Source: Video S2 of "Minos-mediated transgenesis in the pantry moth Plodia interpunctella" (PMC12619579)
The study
The authors inject early moth embryos with mRNA for the Minos transposase (from a fly) plus a donor plasmid carrying fluorescent markers, then screen the injected animals and their descendants for fluorescence.

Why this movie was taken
It documents one marker of a two-marker plasmid, pMi[3xP3::mCherry, FibL::mBaojin], in a living, unfixed larva of the first generation after injection (G1), in the white-eyed wFog strain. mBaoJin is a bright green fluorescent protein placed under 1 kb of the promoter of the Plodia silk gene Fibroin-L; its signal reports where that promoter is active. The plasmid's other marker, red mCherry, is not the channel shown. Single view through the intact cuticle on a fluorescence stereomicroscope with a yellow (EYFP) filter set, displayed in yellow; cuticle can also autofluoresce weakly. Real-time speed; no clock. The scale bar reads 100 pixels, with no physical length given. The caption is inconsistent on age: its title says hatchling, its text says fifth instar.

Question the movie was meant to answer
Where in the live larva, if anywhere, is marker fluorescence seen through the cuticle, and how does it look as the animal moves?

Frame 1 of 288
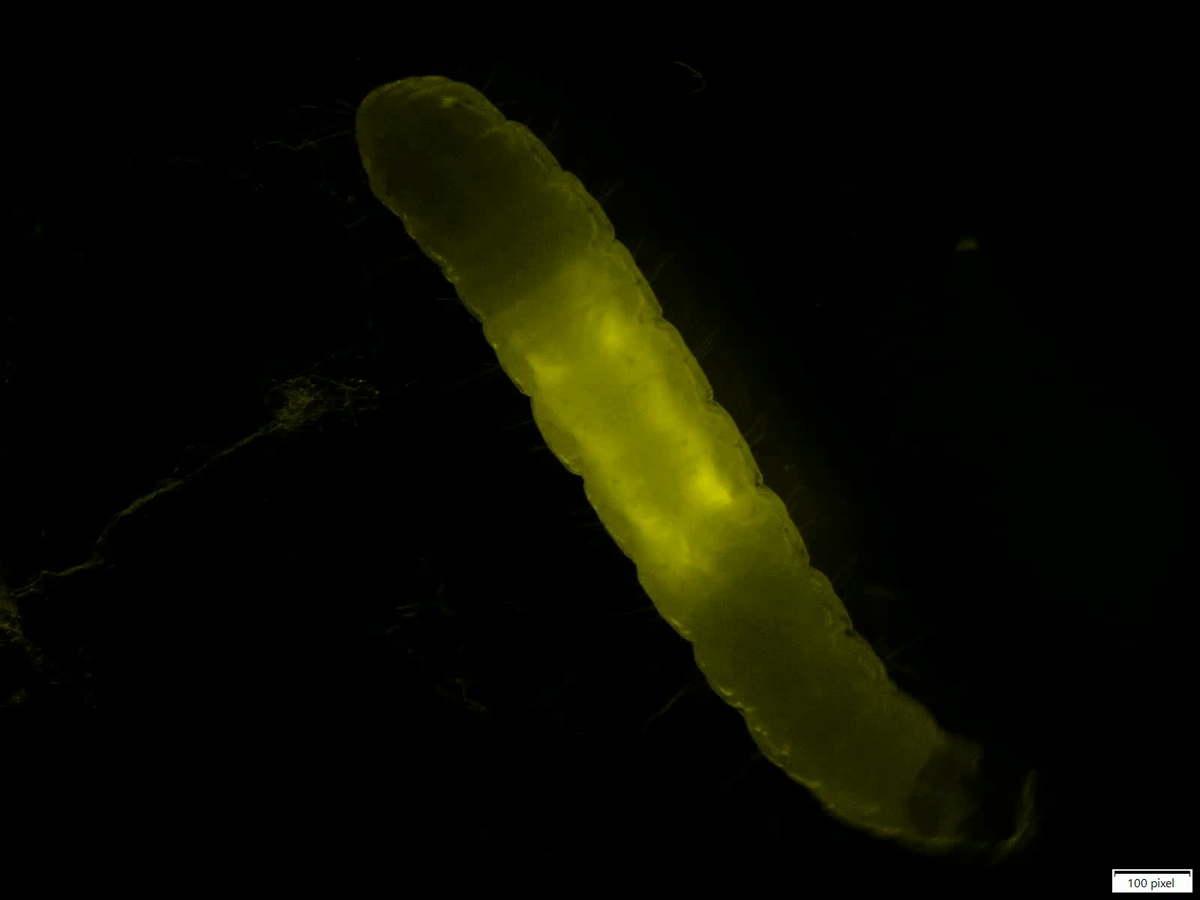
This larva belongs to a species that makes silk in paired labial glands, long tubes of large polyploid secretory cells. In Lepidoptera generally, posterior gland cells make fibroins, including Fibroin-L, which links to the heavy chain and helps it leave the cell. The middle region adds sericins and stores the silk, and narrow anterior ducts carry it to the spinneret below the mouth. Here 1 kb of the Fibroin-L promoter drives mBaoJin, so the experiment asks whether this short fragment confines expression to silk-producing cells in a living G1 animal.

The larva already carries strong signal, restricted to several mid-body segments. Within that stretch, two lengthwise bands with brighter patches flank a dimmer but still glowing midline, a paired layout that fits silk glands beneath the cuticle. The patches are probably folds or thicker gland stretches, and the midline haze probably light scattered through tissue. Gut contents could also glow, but would more likely form a single central column. Both ends and the body-wall rim show only a faint glow, consistent with cuticle autofluorescence. The darker, tapered end is probably the head, though it is too blurred to be sure. Movement should test whether the bands behave as internal organs. Age cannot be settled from this frame.

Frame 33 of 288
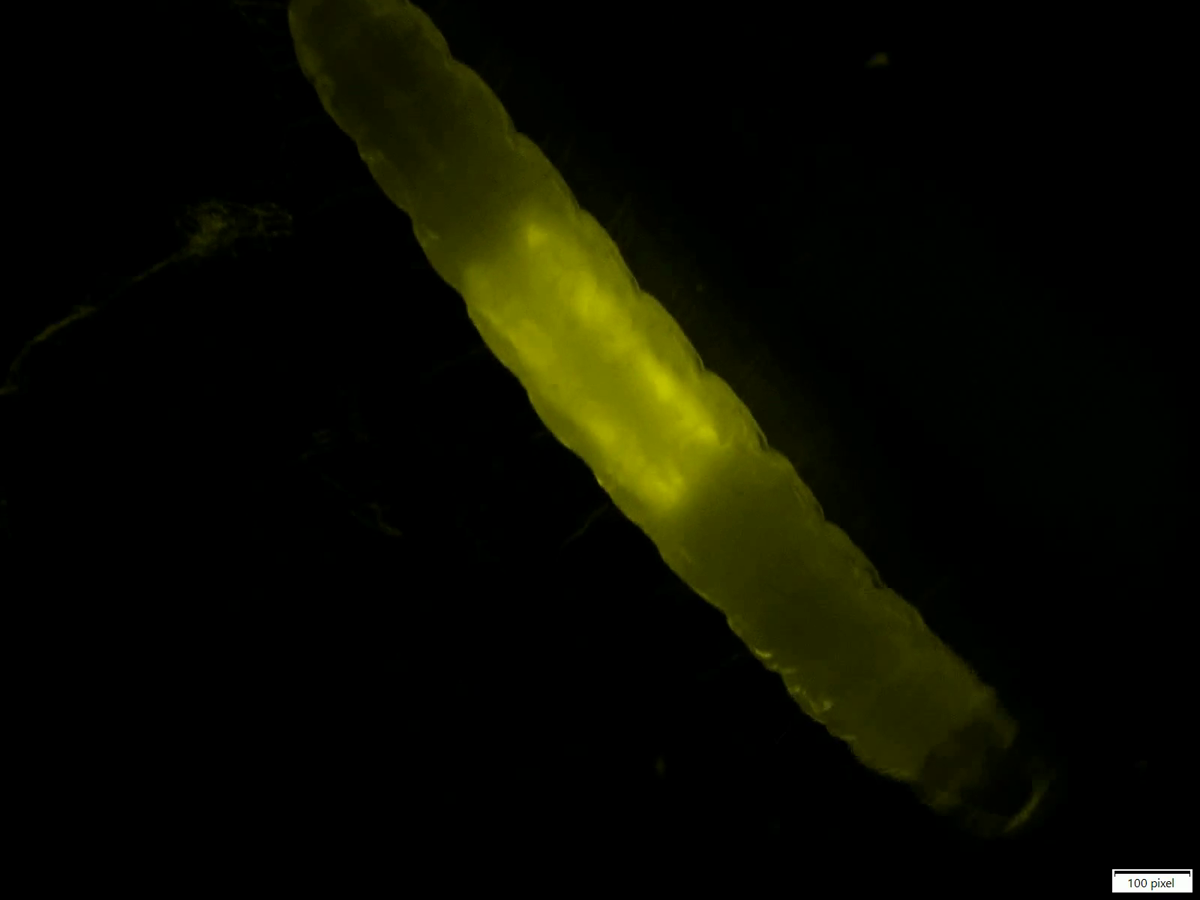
The larva crawls toward its dark end. Measured against debris on the substrate, since the field itself also shifts, its rear creeps forward while the mid-body shortens and thickens; the front then extends quickly and the body becomes longer and slimmer. This fits crawling in other caterpillars, where muscle contraction travels from rear to head and pressurised hemolymph helps extend the body. As the front swings, paired dark plates split by a pale midline appear behind the dark tip. They look like the prothoracic shield behind the head capsule, making my head assignment secure and the view largely dorsal.

The signal stays in the same mid-body segments, and the paired bands crowd, then stretch and straighten with the body. That supports an internal paired organ, probably the posterior silk glands, although fluorescent tissue beside the gut remains possible. Brightness changes this quickly probably reflect tissue geometry and focus, not promoter activity.

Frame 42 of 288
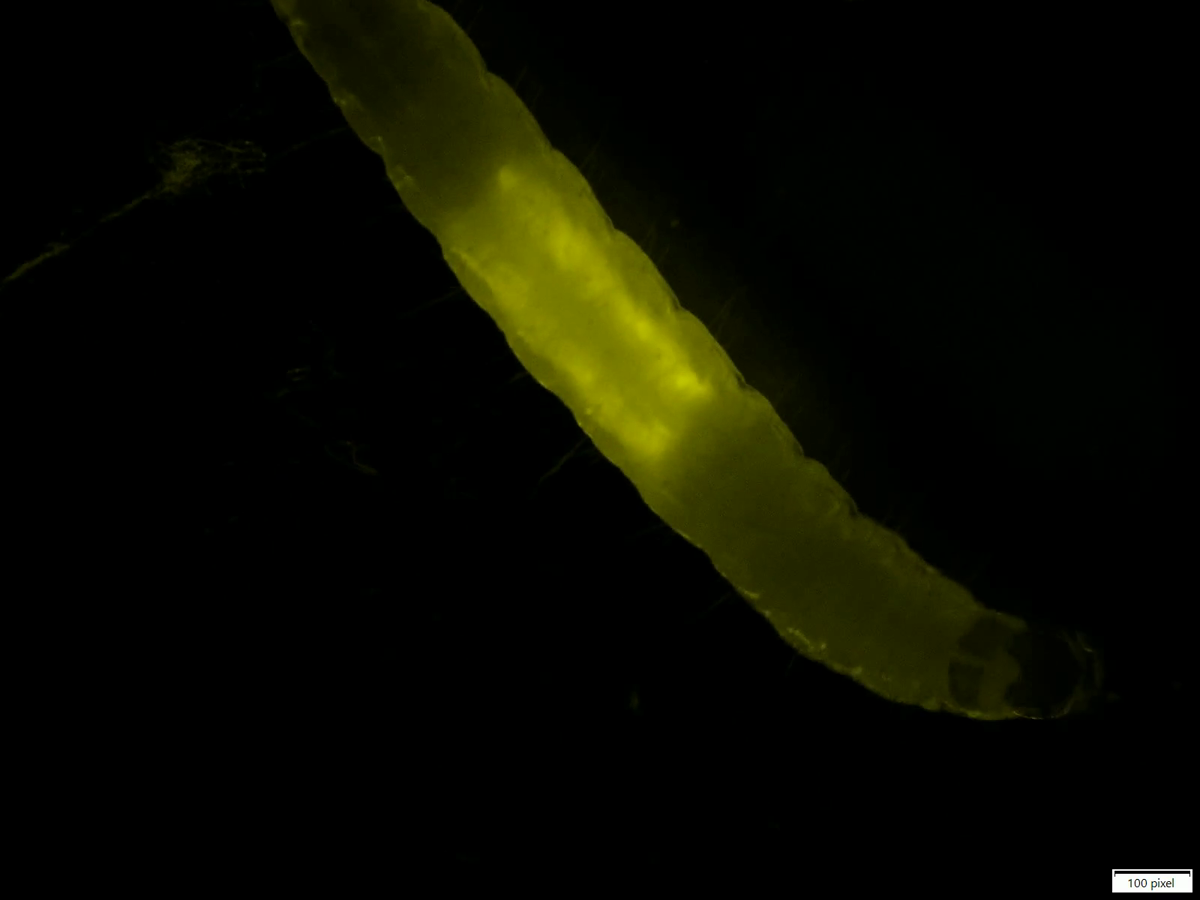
The larva has stopped advancing and is steering: it bends its thorax and front abdomen sharply to its left, taking the view as dorsal, then holds the curve with only slight further adjustment. Nearly all of the turn happens at the start of the interval. The mid-body and substrate debris shift together, so most of that displacement is the field moving, while the trunk stays in place, probably anchored by its prolegs. Longitudinal muscles on the inner side probably shorten as those opposite relax. This may be exploration: *Pieris* caterpillars also hold with the rear of the body and bend the front to test the substrate before moving (PMC12015574). Caterpillars swing the head when laying silk too, but no new thread is visible.

The paired plates behind the head capsule are now clear, supporting the prothoracic shield. The glowing bands keep their layout and their abrupt front limit while the segments ahead bend without lighting up. That fits FibL-driven mBaoJin confined to posterior gland cells, which in *Plodia* run beside the gut from the third to the fifth abdominal segment (PMC12661448). The darkness ahead is weaker evidence, because the thick middle gland lies beneath the gut there and signal in it could be hidden from above.

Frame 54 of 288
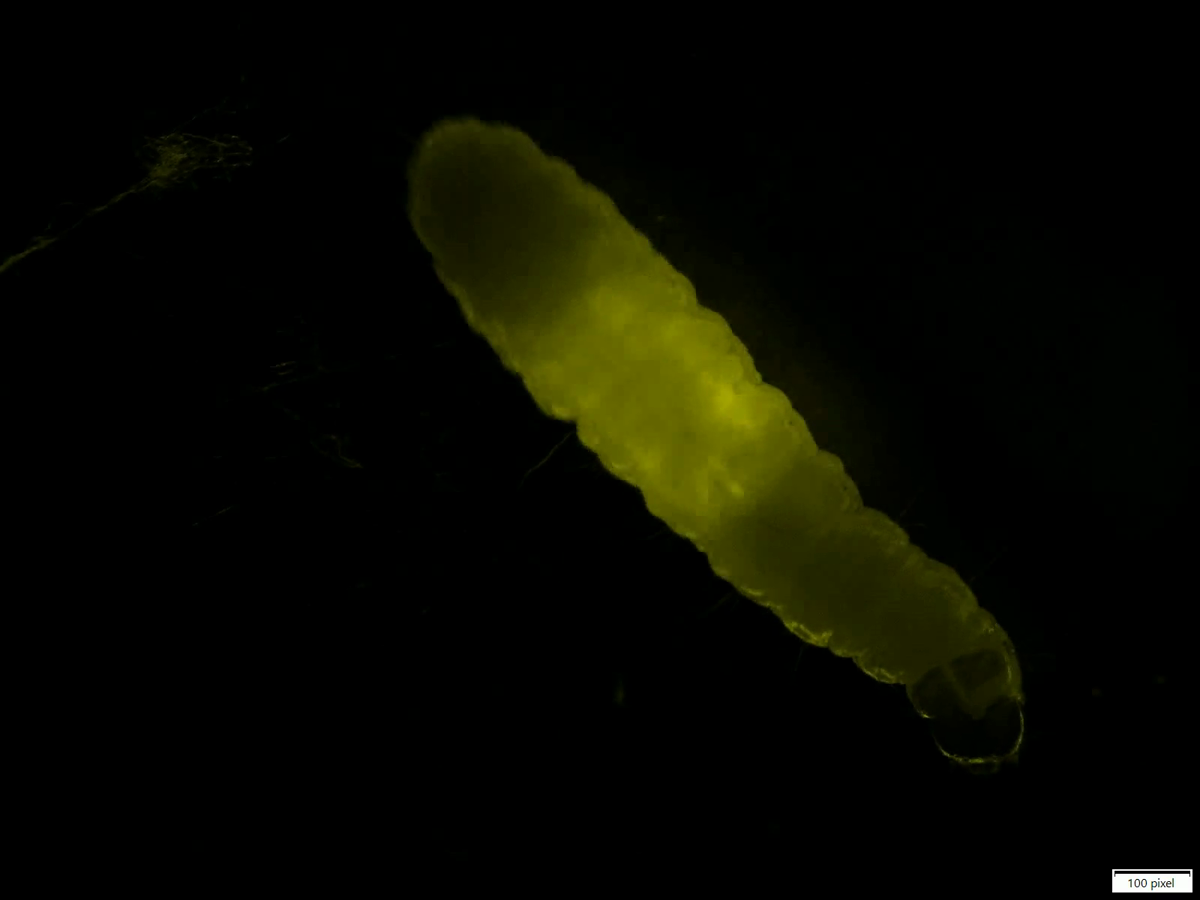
The larva ends its turn and begins a new forward step. First the head and thorax swing back to its right, past the body axis, while the mid-body barely moves. Then the head holds its place as the rear is drawn quickly forward. Shortening appears in the hind segments, then reaches the glowing mid-body, so the trunk ends short, thick and deeply creased. The fixed head and advancing rear fit a crawling wave rather than a defensive recoil. Longitudinal muscles probably contract segment by segment, with the thoracic legs perhaps holding the front.

The mBaoJin region shortens and widens with its segments, and its two bands blur toward one another, leaving the brightest patches at the front. Gland tubes compressed and folded within a thicker, less focused body would do this, although blurred bands discriminate less well against gut fluorescence. The now-visible hind end stays dark even when compressed, so the signal also has a rear limit, as expected for expression confined to one organ.

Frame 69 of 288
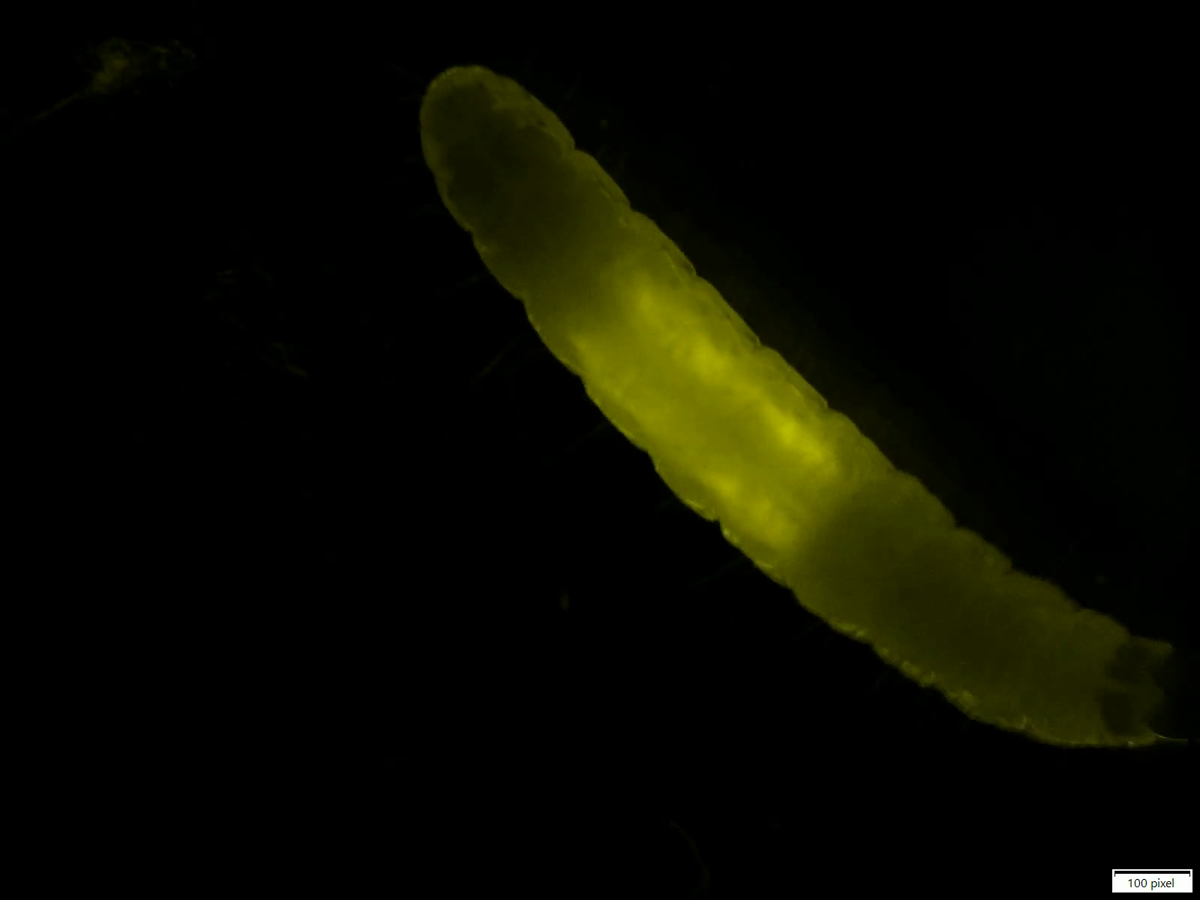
The larva completes its forward step as the crawling wave passes from the rear to the thorax. The hind end moves a little further forward, then holds, probably gripped again by its terminal prolegs. The swelling and blur pass through the glowing mid-body into the dark segments ahead, probably as each segment shortens and is lifted to move its prolegs. The front then extends quickly, with the head bearing left and partly leaving view. Segment relaxation and displaced hemolymph probably aid this extension.

As the trunk lengthens and flattens, the blurred mBaoJin signal resolves again into two bands flanking a dimmer midline. This supports paired silk glands over a single gut column and favours folding and focus, rather than a change in expression, as the cause of the earlier blur. The front limit briefly follows a crisp transverse fold at peak compression, then softens, so the overlapping body wall may sharpen or hide the gland's true end. The extended front still shows no bright duct.

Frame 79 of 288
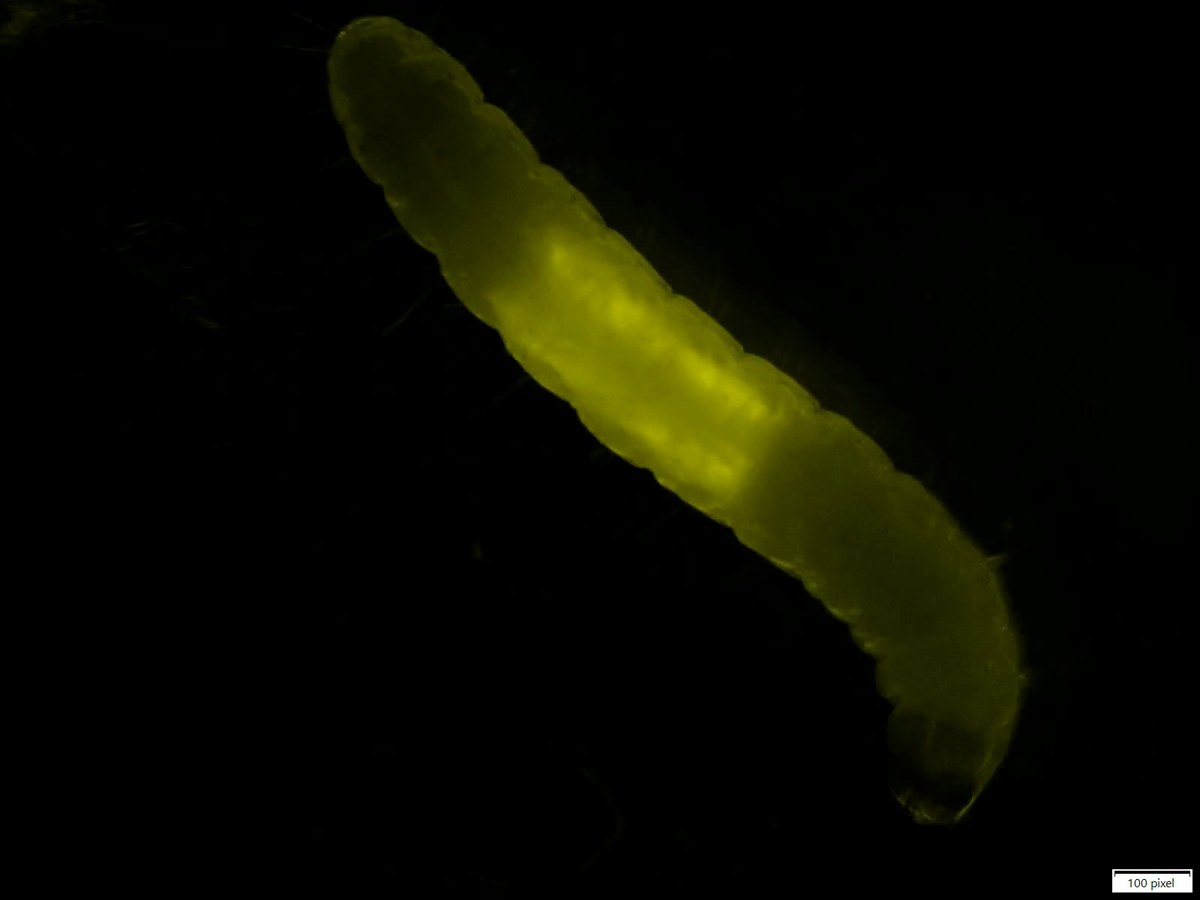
The larva stops reaching left and sweeps its head to its right, with the rear staying put. The head and thorax first hold the leftward reach, then swing back quickly across the body axis into a tight curve. The hind end keeps its place against the substrate debris, so its prolegs probably act as the anchor. Creases gather on the inner, right flank while the outer flank stays smooth, as expected if right longitudinal muscles shorten and left ones lengthen. Repeated side-to-side reaching probably samples the surroundings; silk laying looks similar, but no new thread is visible.

In the mid-body, the two mBaoJin bands sharpen slightly as the trunk settles, keeping the same patches and extent. The front limit remains clear without the earlier peak compression, so a crawling fold alone does not create it, although it still lies near a segment boundary. The curved thorax shows no bright duct, again consistent with expression restricted to the posterior silk gland.

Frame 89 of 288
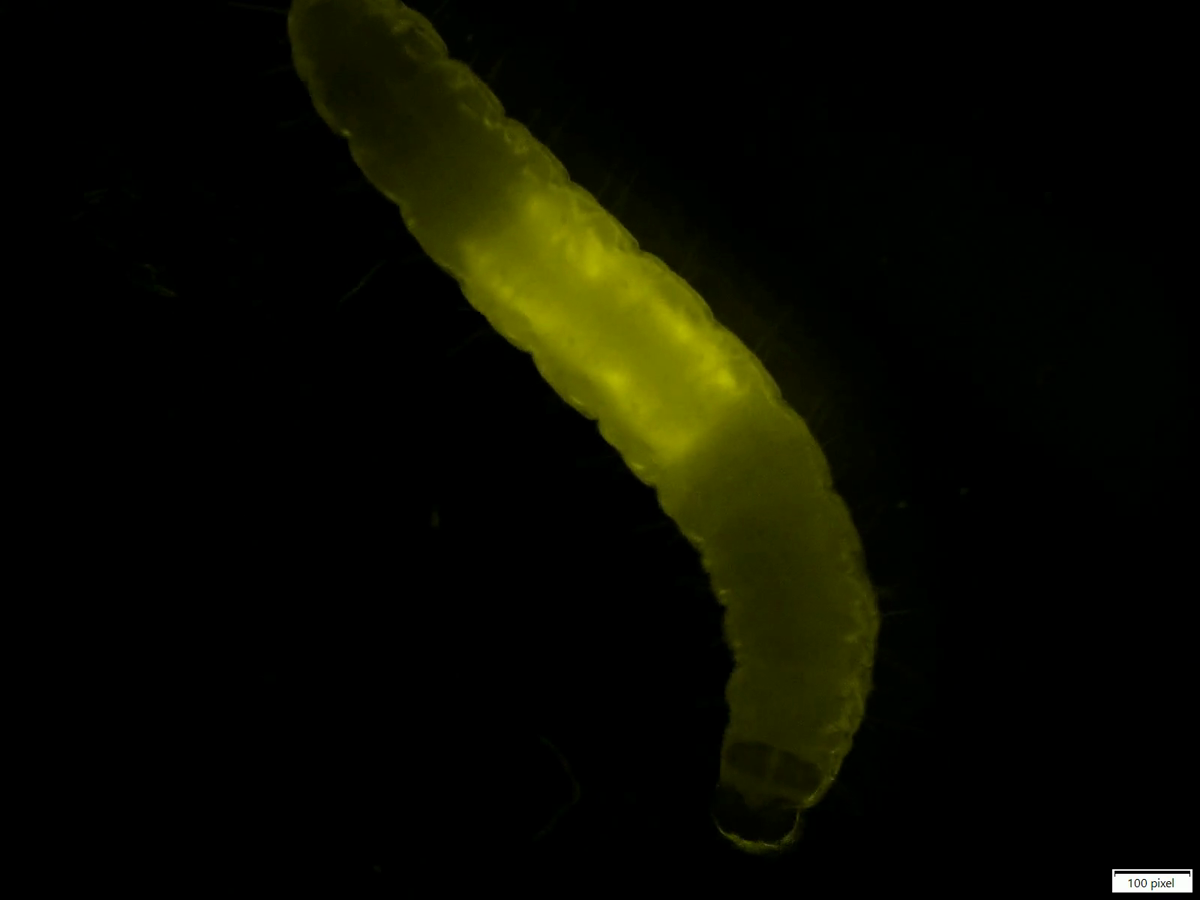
The larva deepens its rightward turn by moving the bend farther back, from the thorax into the segments just ahead of the glowing region. The head first shifts little, then flicks right in a short, fast phase, and finally uncurls and extends slightly, so a tight hook becomes a smooth arc. Against the substrate debris, the rear and mid-body barely move. The prolegs probably hold them while longitudinal muscles shorten along the right side of progressively more posterior segments and thoracic muscles then relax. This looks like reorienting before a step, but no step has begun. No new silk is visible: the faint fibre near the head was already there.

The paired shield plates come back into focus, undistorted on either side of their midline, so the animal has bent without much roll. The mBaoJin bands and their patches also sharpen, probably through focus or body posture. Their front limit keeps its place on the trunk although the bend now reaches it, further evidence that it marks where the fluorescent tissue ends or drops out of view, not a fold.

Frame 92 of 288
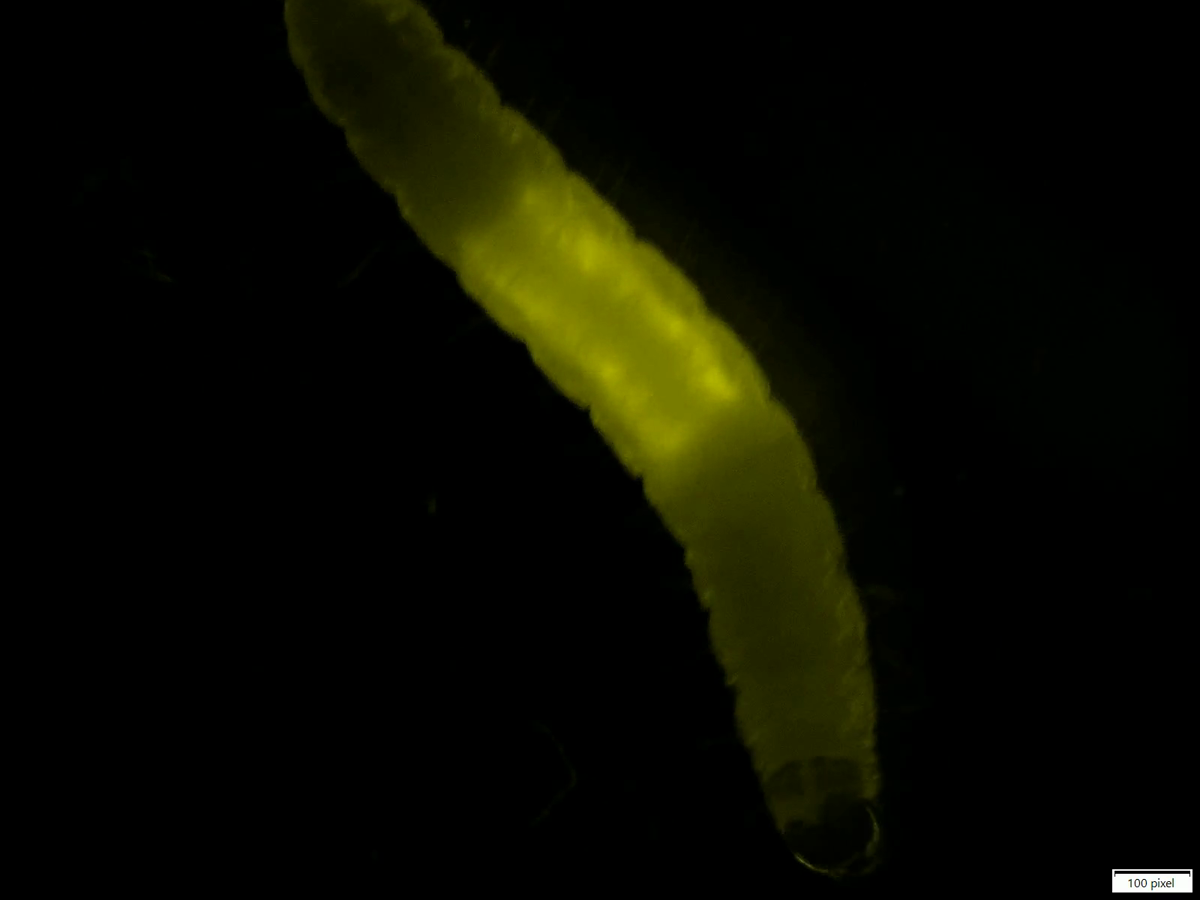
The larva undoes most of its rightward turn: the head and thorax swing quickly back to its left and reach slightly forward, so the arc opens into a shallow curve. The swing is fastest midway and then slows. The rear and mid-body barely shift against the debris, which suggests that the prolegs still hold while right-side longitudinal muscles relax and left-side ones shorten. Reversing so soon fits another exploratory sweep better than my earlier suggestion of reorienting before a step. No crawling wave has begun and no new thread is visible.

The mBaoJin bands straighten only slightly, keeping their patches, dim midline and front and rear limits. The straightened segments ahead still show no bright duct, so the dark zone was not produced by the bend. The bands and cuticle soften together at the end, along with the debris, so this is probably a focus change, not a loss of reporter signal.

